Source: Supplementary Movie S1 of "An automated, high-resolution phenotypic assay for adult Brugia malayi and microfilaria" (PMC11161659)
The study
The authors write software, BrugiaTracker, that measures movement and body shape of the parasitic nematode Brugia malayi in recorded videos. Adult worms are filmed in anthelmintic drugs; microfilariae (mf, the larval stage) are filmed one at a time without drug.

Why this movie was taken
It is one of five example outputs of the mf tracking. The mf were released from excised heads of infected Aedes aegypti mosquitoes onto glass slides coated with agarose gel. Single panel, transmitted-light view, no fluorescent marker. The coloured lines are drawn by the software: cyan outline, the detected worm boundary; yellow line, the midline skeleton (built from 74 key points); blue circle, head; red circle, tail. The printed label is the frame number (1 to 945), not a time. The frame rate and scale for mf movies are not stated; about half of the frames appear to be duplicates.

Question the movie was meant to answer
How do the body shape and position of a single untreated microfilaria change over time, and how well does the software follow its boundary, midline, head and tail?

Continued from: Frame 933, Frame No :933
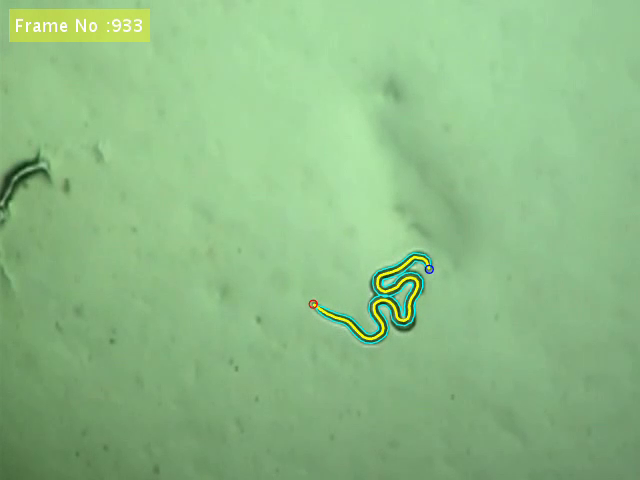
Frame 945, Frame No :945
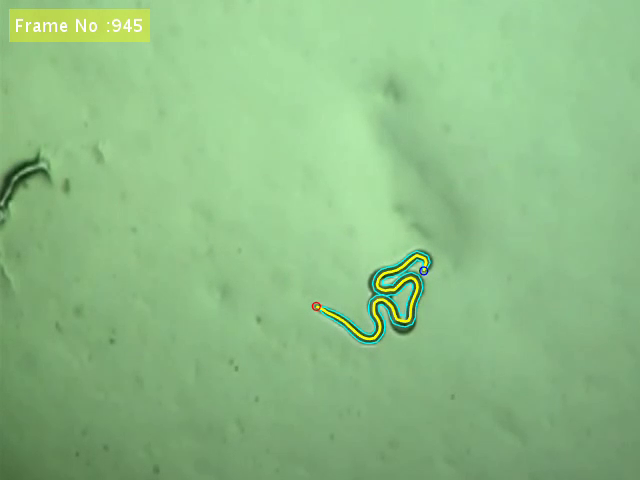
The larva's reversal stops, and the first hint of renewed forward motion appears as the movie ends. The head no longer withdraws but curls further inward around the front crest, mostly midway through the interval and then hardly at all. Anterior muscle on the inside of the hook has probably shortened further. The tail, still at first, then draws in slightly as its arm straightens from a shallow S into a plain slope. The new tail bend I proposed as a source of headward waves therefore did not grow or travel.

The rear trough stays nearly fixed on the gel and the mid-body loop persists, its narrow corner broadening a little. Stored length has not yet unfolded. Forward sliding may be starting, as after an earlier stall, but relaxation of the tail could also explain the small draw-in. Across the movie, this undrugged larva repeatedly switches direction, and many head bends fade before becoming body waves. The narrow corner still lies partly outside the outline, limiting curvature there.

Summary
A microfilaria moves by contracting longitudinal muscle on alternating sides against a pressurised body cavity and elastic cuticle. Bends gripped by the gel can then let the body slide along its own track. This larva started stretched out with about six bends (frame 1). It slid forward until about frame 80, then backed up to about 160. After a stall, its front alone briefly pulled back (about 200–217) while the tail paused; the head then turned and the larva crawled slowly forward (about 230–345), then stalled. A second reversal ran from about 425 to 555. Forward crawling resumed with a large new half-wave (about 600–700), stalled by 743, and returned until about 840. A third reversal ran to about 933, and at 945 it had stopped with the tail drawn slightly in. Bends shifted tailward along the body during forward sliding and headward during reversals, with some slip. Head and tail often moved out of step, so length collected in mid-body folds. The body's centre finished only about a tenth of a body length from where it began.

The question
The movie answers this partly. Shape changes continually: the larva goes from extended (1) to tightly folded (287, 459), brings its ends closest near 601, partly reopens (701), then folds into a loop (945), with its ends about half as far apart as at the start. Position changes little because forward and backward runs largely cancel. Speeds and bending rates cannot be given without frame rate and scale, especially with duplicate frames. Head and tail labels keep a plausible identity throughout. Boundary and midline fit well in open postures (1, 701), but miss dark neck tissue (about 250–490), become uncertain where the tail touches the body (about 385–565), and cut a corner near the end (about 917–945). The traced body appears about a tenth shorter in some folded postures (265, 945), probably because of such shortcuts. A nearly still head tip can also hide withdrawal (493–553, 885–915), so tip position alone understates backing up.

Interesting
1. Front and rear often move out of step, with length stored between them (111–173, 200–217, 425–531, 861–933). Head and tail may have partly independent rhythm generators, as shown in *C. elegans* when coupling along the body is disrupted [PMC5780042, PMC5780044], or grip may simply differ along the body. The mismatch is fairly certain, its cause is not. Curvature maps on gels of different stiffness, plus local laser ablation, could separate these.

2. Many head bends fade before becoming body waves (329–369, 701–743). They could be exploratory sweeps or failed propagation. I am moderately sure of the pattern, less so of its purpose. Counting sweeps in many larvae, with and without host or mosquito cues, would test exploration; calcium imaging, if achievable in this parasite, would test propagation.

3. Three reversals occur without a visible trigger. Spontaneous switching could keep a larva near one place, but handling or contact between its folds could also provoke it. One larva cannot decide. Longer recordings, gentle touch and altered gel grip would help, as would checking whether reversals follow self-contact more often than chance.

